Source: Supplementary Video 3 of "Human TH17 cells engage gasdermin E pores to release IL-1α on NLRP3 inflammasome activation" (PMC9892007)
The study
The authors use human blood cells to examine how Th17 cells make and release IL-1α, and whether this matters for the response to the fungus Candida albicans.

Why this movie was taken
It is one of four conditions (medium alone, Th17 supernatant, IL-1α-depleted Th17 supernatant, recombinant IL-1α). Here human CD14+ blood monocytes were kept for 18 h with supernatant from Th17 cells stimulated for 5 days with anti-CD3 and anti-CD28, from which IL-1α had been removed by immunoabsorption. Heat-killed, FITC-labelled C. albicans yeast was then added (1:3 ratio). Green is FITC on the yeast; the monocytes are unlabelled and seen in bright-field. The frame shows four panels, probably the four independent fields imaged per well. Objective ×10, 37 °C, 5% CO2. The paper states 10-min intervals for 5 h, but the file has 139 frames, so the real interval or duration is unsure. No clock or scale bar.

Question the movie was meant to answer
What happens to the yeast and the monocytes over time when the Th17 supernatant lacks IL-1α?

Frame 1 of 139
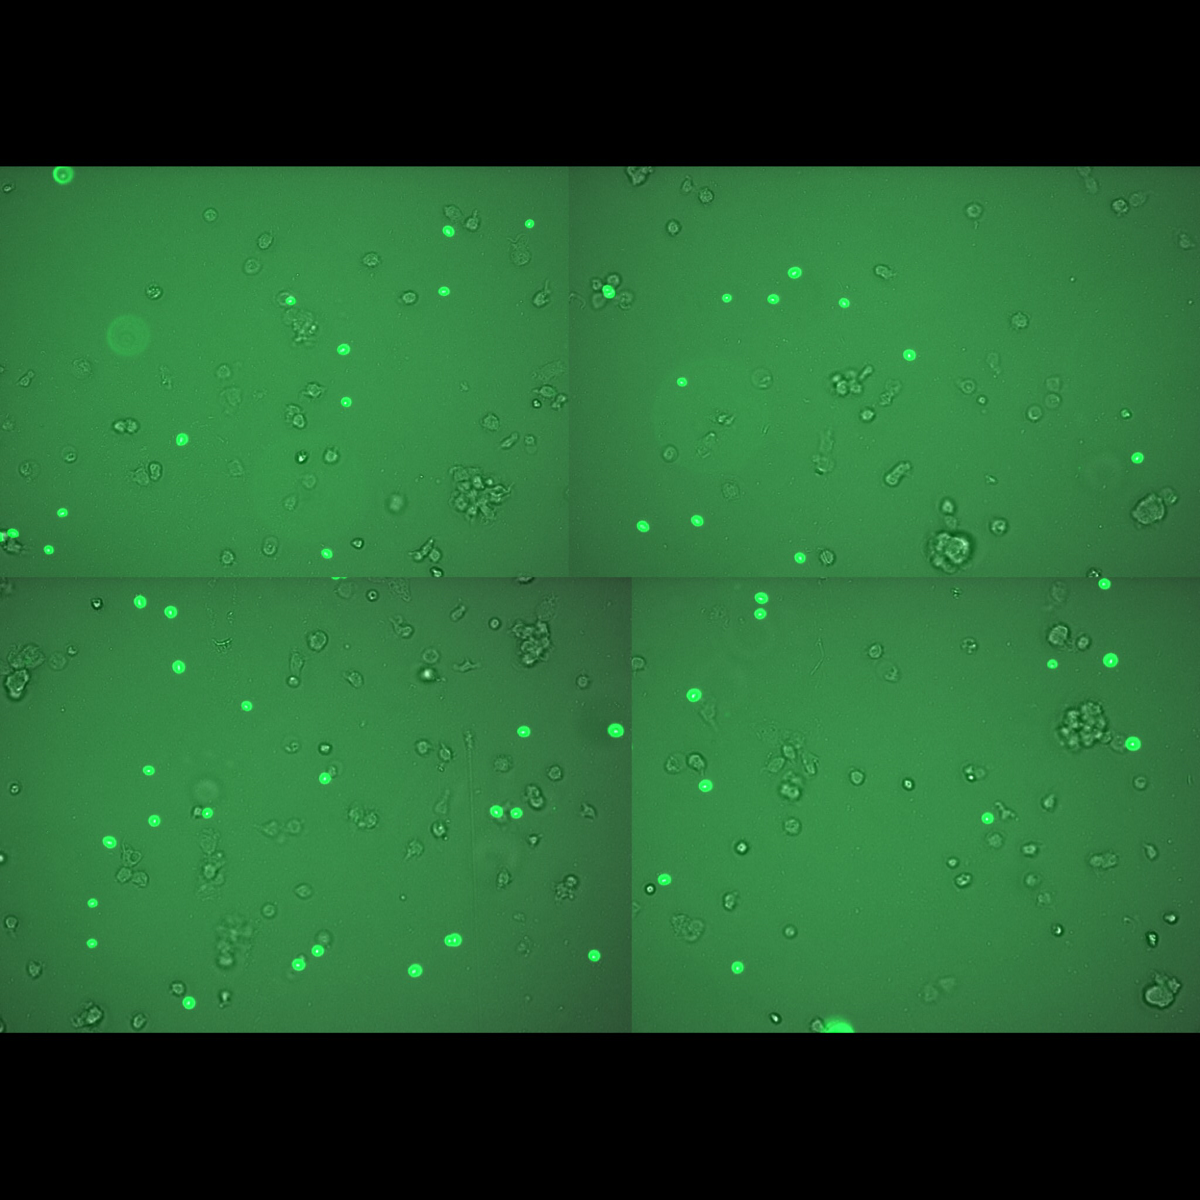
Human monocytes meet an inert fungal target here, and the experiment asks how well they find and engulf it after 18 h in Th17 supernatant stripped of IL-1α. Monocytes are known to take up heat-killed Candida mainly through Dectin-1, which binds wall β-glucan (PMC4643028). They then push actin-driven membrane around the yeast and seal it in a phagosome that acidifies. Heat killing exposes β-glucan and prevents growth or hyphae, so any yeast movement must come from monocytes, settling or drift. IL-1α can act on monocytes through IL-1R1; the depleted supernatant probably still carries other T-cell cytokines, so the medium-alone and complete-supernatant movies are needed to isolate its effect.

At this point the encounter has barely begun. Most FITC-labelled yeast lie singly or in pairs away from monocytes, and defocused halos are probably yeast still sinking. A few touch monocytes or small groups, but contact at this magnification does not prove uptake. The monocytes outnumber the roughly 60 yeast in focus, but with yeast still in suspension this says little about the final ratio. Many monocytes are round, while others are spread or elongated, suggesting adhesion and motility. Several have already formed multicellular clusters, mostly without yeast, so this clumping probably arose during conditioning. Later FITC dimming could reflect acidification, degradation or bleaching.

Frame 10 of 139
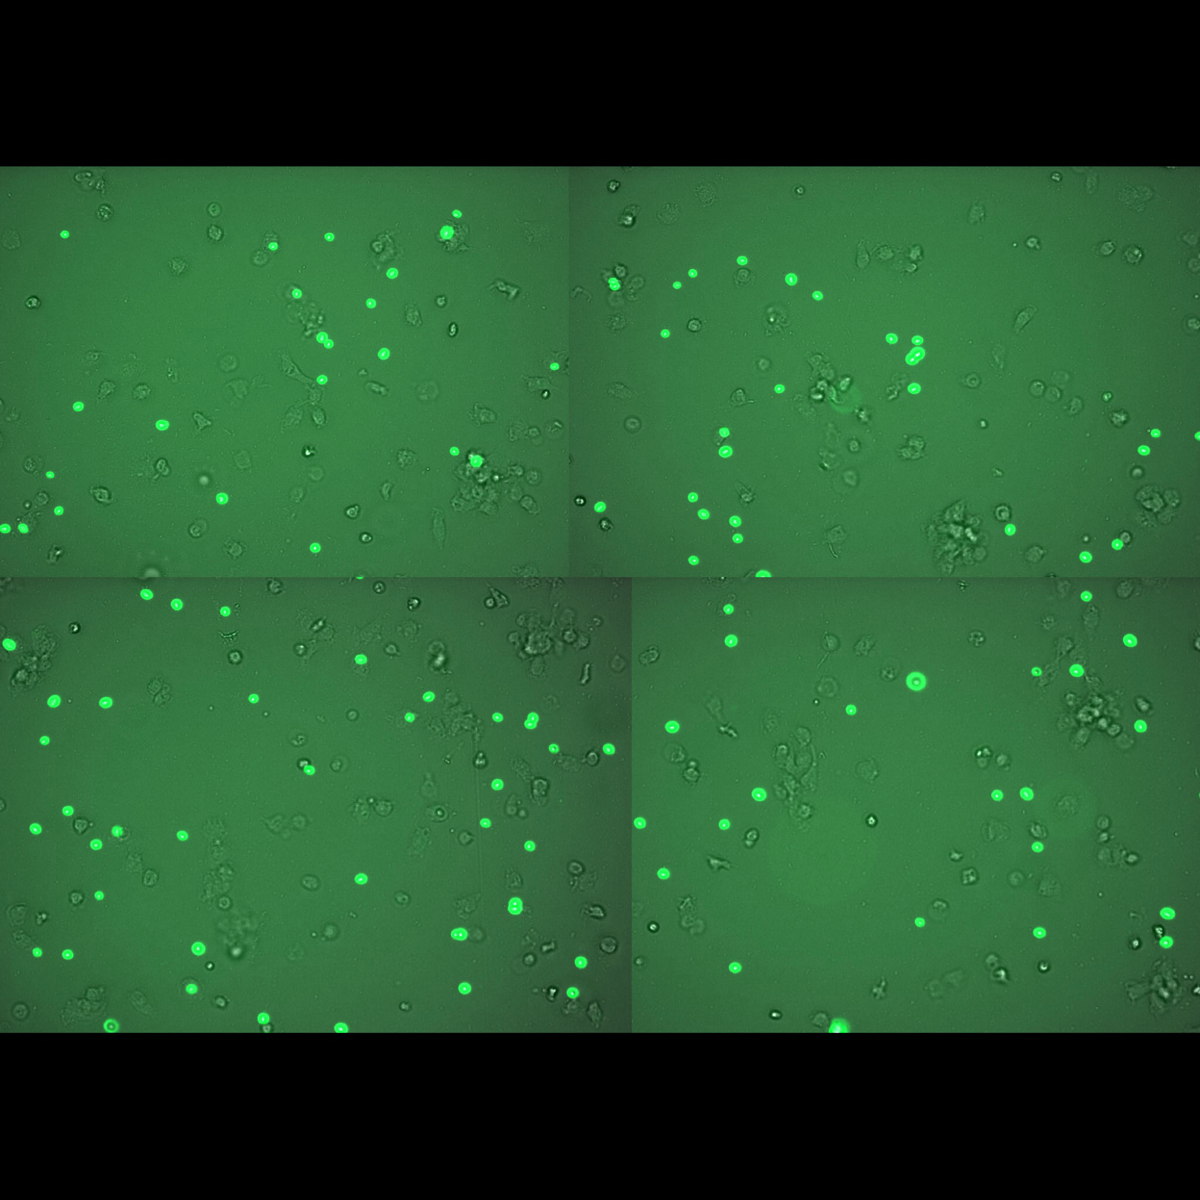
The yeast are still being delivered by gravity, so target supply, more than capture, dominates this interval. Sharply focused FITC-labelled yeast rise from about 60 to about 110 across the four fields, while defocused halos come and go as new cells sink. Dead yeast cannot divide, so this increase is sedimentation and lateral drift.

The monocytes are active meanwhile. Several compact clusters have loosened and flattened, and some cells have drawn out into elongated or process-bearing shapes, probably through actin remodelling and integrin adhesion. Fungal recognition could contribute, but so could settling after handling. A few contacts have formed, including bright yeast now on a large cluster that had none at first. Whether these are bound or engulfed cannot be resolved. Most yeast remain separate and bright, so widespread uptake or gathering has not yet begun.

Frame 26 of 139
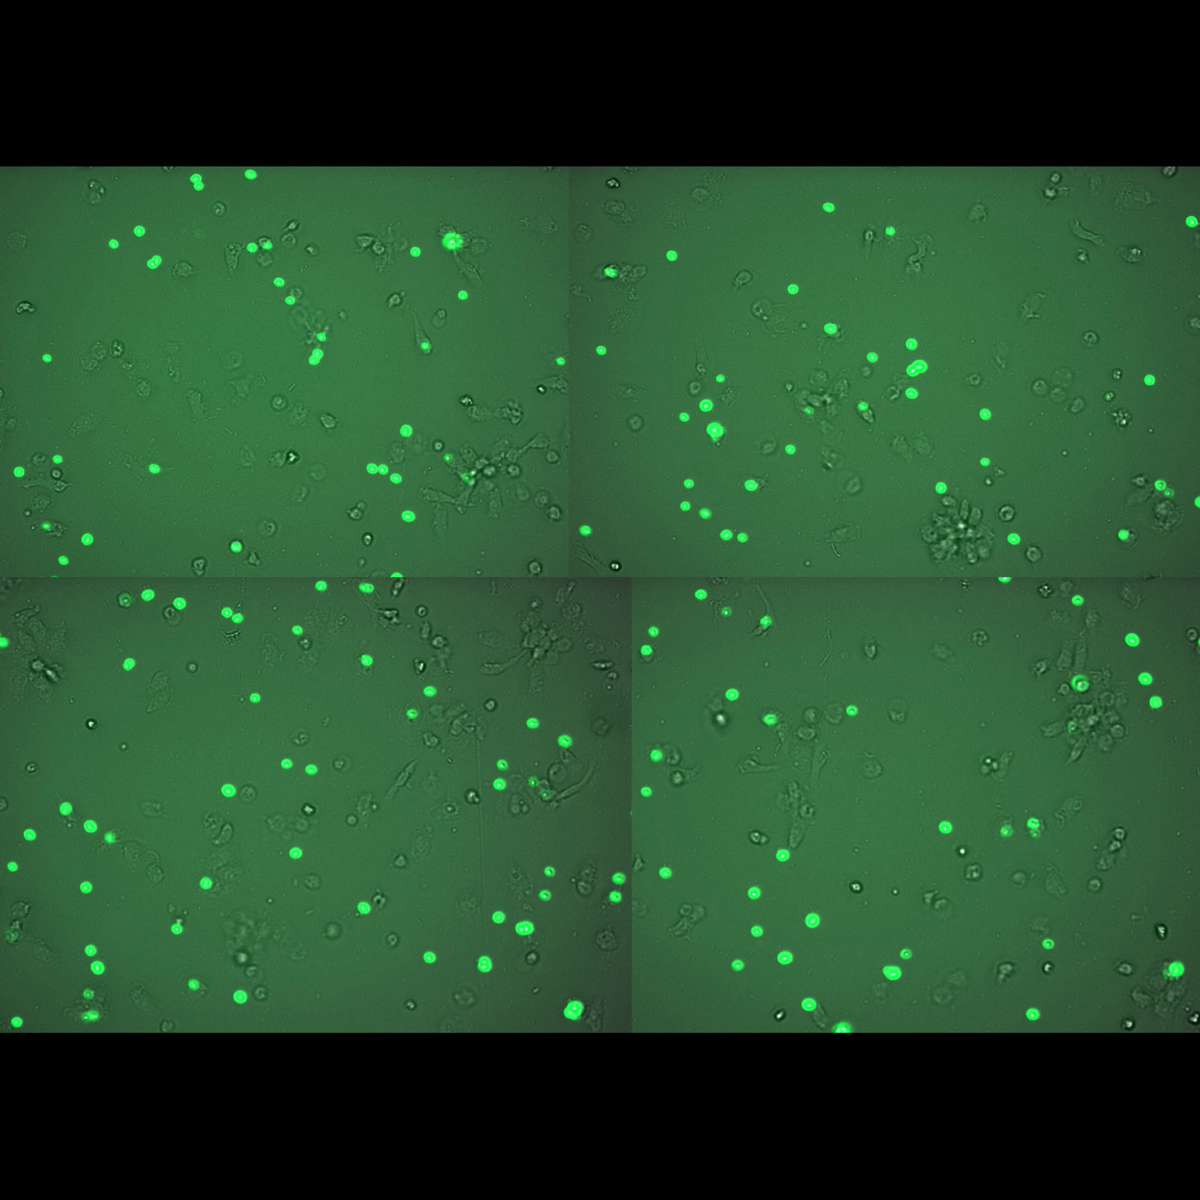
Some monocytes have now moved from touching yeast to probably engulfing them. Several elongated or spread cells carry yeast within their outlines, and a few of these yeast, notably in the clusters and in a neighbouring pair of monocytes, look smaller, dimmer and less regular than the free ones. Free yeast nearby stay bright, so general bleaching is an unlikely cause. FITC fluorescence is known to fall at acidic pH, which makes phagosome acidification plausible, although light loss through the overlying cell or a shift out of focus could look similar.

The monocytes have also become more polarised. Long cells now radiate from clusters that were more compact, and others extend processes as single cells, probably through actin-driven protrusion and adhesion. The clusters persist as anchored, loosened groups and have not gathered most of the yeast. Sinking yeast still arrive, and many on the bottom shift position, so some contacts may be chance. Most remain free and bright, so capture is still limited.

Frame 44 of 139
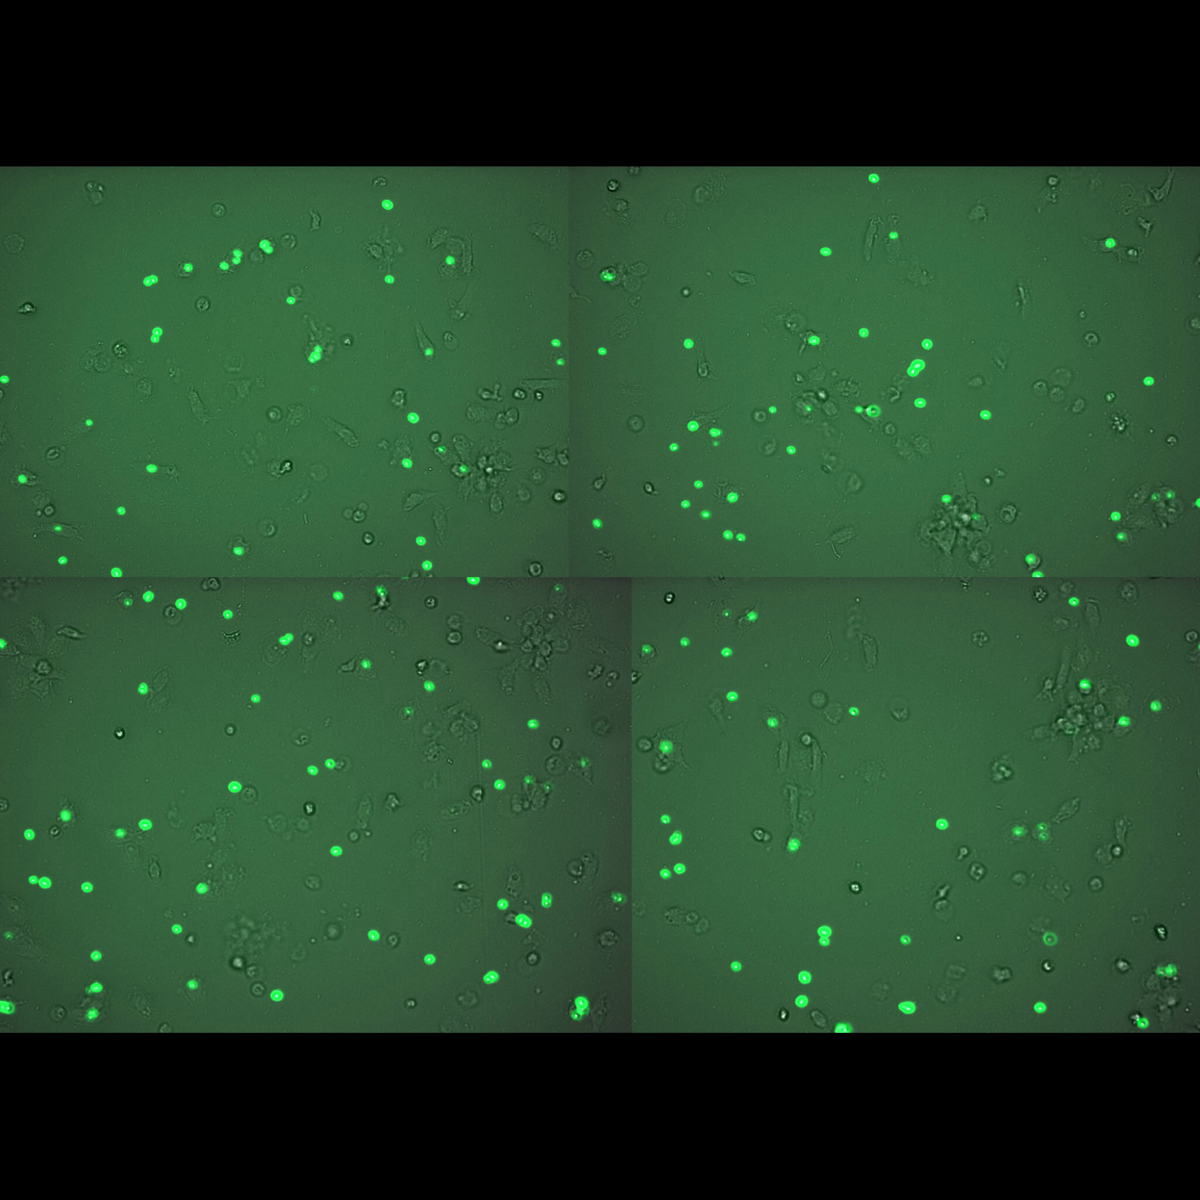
Monocytes are still capturing yeast one at a time, and uptake now looks more convincing. In the pair of monocytes already carrying dim yeast, a further yeast lies at the edge of one cell, nearly full-sized, as the interval opens. Over the next 10 or so frames it moves into the cell's outline and fades to a small, weak signal, while a free yeast close by loses much less. Bleaching would affect both, so this fits engulfment into an acidifying phagosome, although shading by the cell or a small focus shift remains possible. Similar dimming or uneven signal appears in other yeast associated with monocytes, including some single cells. Part of the dimming may be general, because drifting yeast also fade a little.

Delivery still depends partly on drift. In one field several free yeast slide the same way early on and then settle into a loose row, which is simpler to explain by fluid than by each being pulled by a monocyte. The clusters stay anchored and gain only a few yeast at their edges, while individual monocytes keep changing shape and position. Most yeast remain bright and apparently free, so uptake is advancing gradually, without broad clearance.

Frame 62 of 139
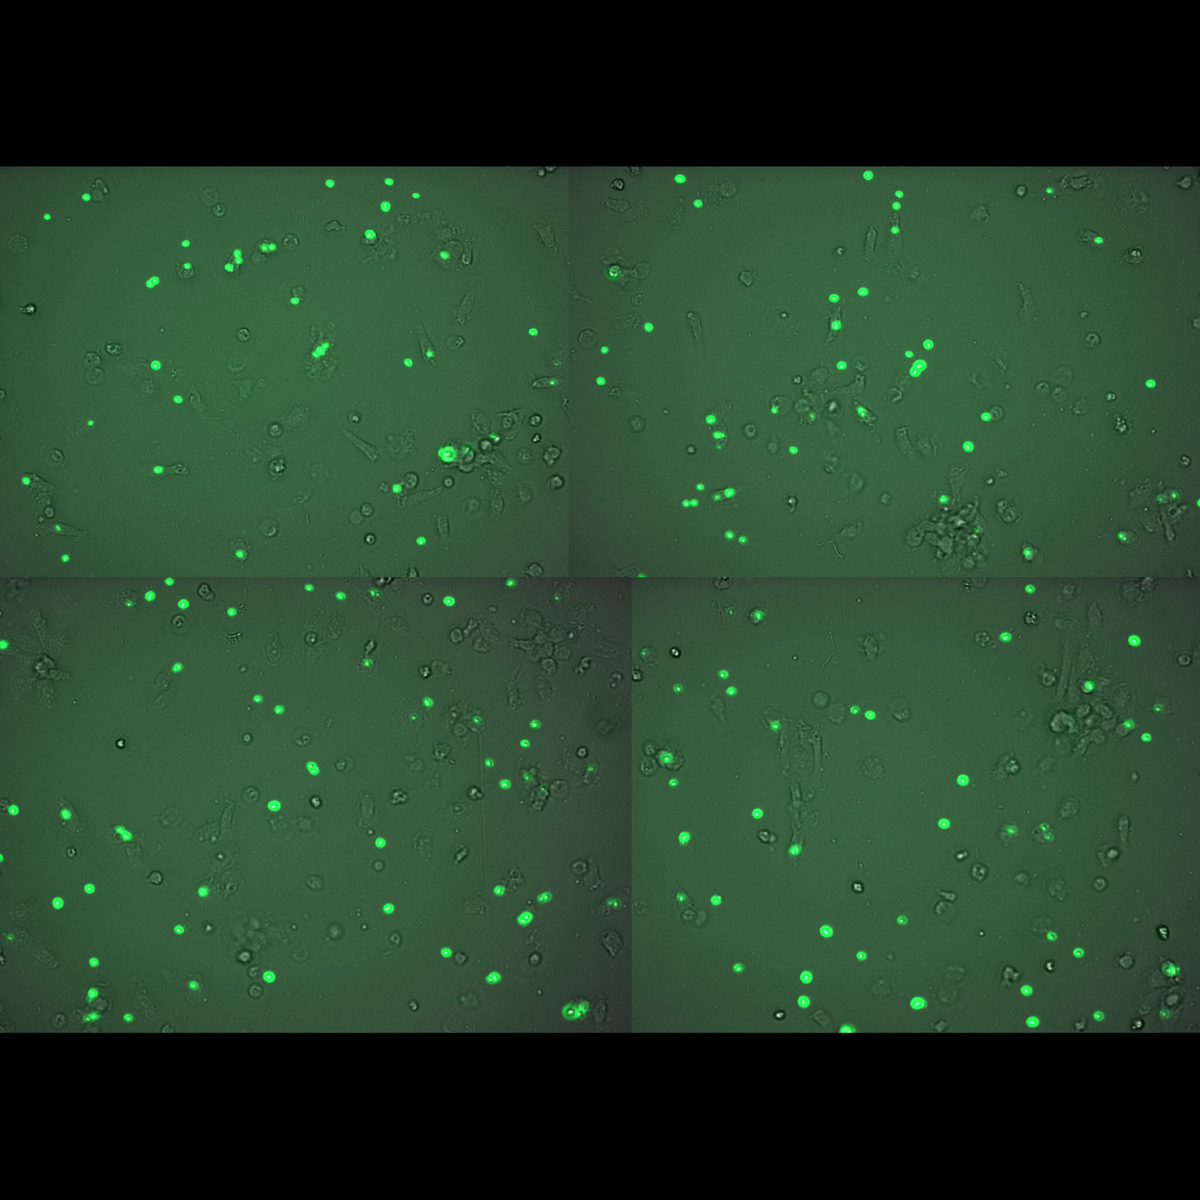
Monocytes are now accumulating yeast at a few sites, so some are taking on several targets. In one field, a yeast already against a monocyte stays put while a free yeast drifts up and remains beside it, suggesting that contact can hold a chance arrival. At one large cluster, a free, bright yeast reaches a cell at the edge that already carries a dim yeast, and joins it by frame 48. The two stay together on the flattened cell. From about frame 56 the combined FITC-labelled body roughly doubles in apparent area without any visible new arrival. The cell is probably rounding up and lifting its load above focus, although an unseen third yeast is possible. A second yeast beside it becomes dimmer and ring-like. Elsewhere a small group of monocytes holds a bright, partly ring-like signal, probably a loaded cell, although defocus could contribute.

Several yeast within single monocytes stay dim and uneven, consistent with retention in phagosomes, while most free neighbours remain bright. Monocytes beside and between the clusters have lengthened further, probably through continued actin-driven spreading. Most clusters still hold few visible yeast, and many bright yeast remain free or drift, so capture stays patchy.

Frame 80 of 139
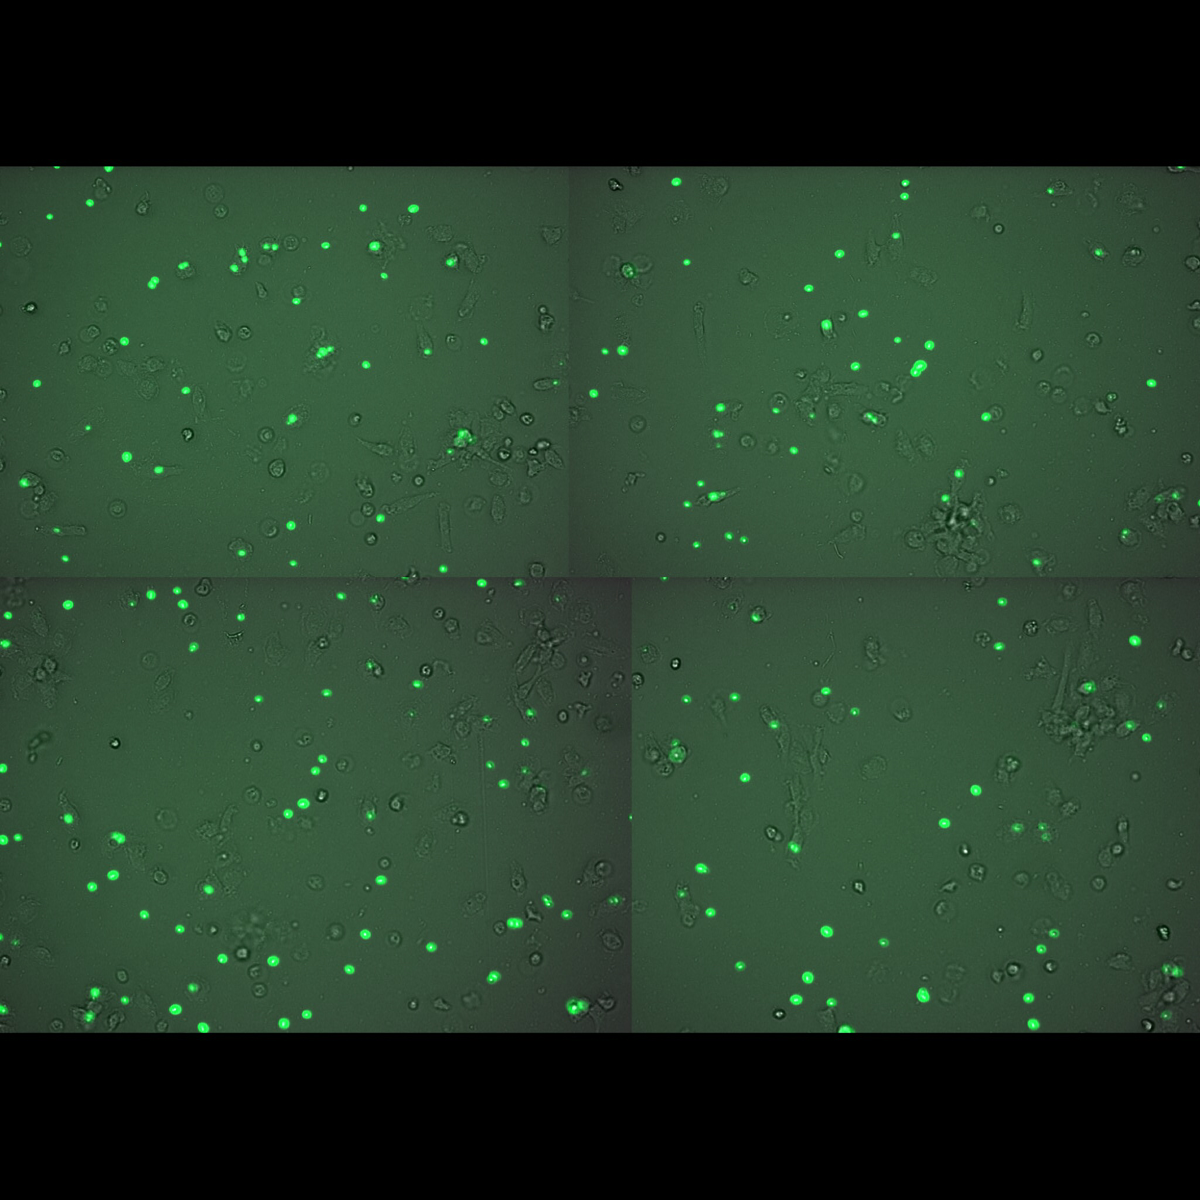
Monocytes make one clear capture and rework loads they already hold. In one field, a free yeast reaches the lower end of an elongated monocyte at about frame 63 and stays at its tip for roughly ten frames. It then swells into a ring, probably as the cell lifts or cups it, and within a single frame lies inside the cell's outline, smaller, dimmer and patchy, where it remains. Holding, drawing in and then dimming is what engulfment should look like, with acid quenching or shading by the cell lowering the FITC signal.

At the large cluster, the big FITC-labelled body sits on a rounded cell until about frame 74, then breaks up into several smaller, uneven signals as that cell flattens and becomes irregular. The loaded cell therefore rounded up and spread again in place, and its earlier size and brightness were probably exaggerated by lying above focus.

Several yeast on monocytes keep their positions while free neighbours slide and regroup, which supports physical retention. In another cluster, with branched processes, two yeast lie at the edge. Many free yeast remain bright, so clearance is still partial.

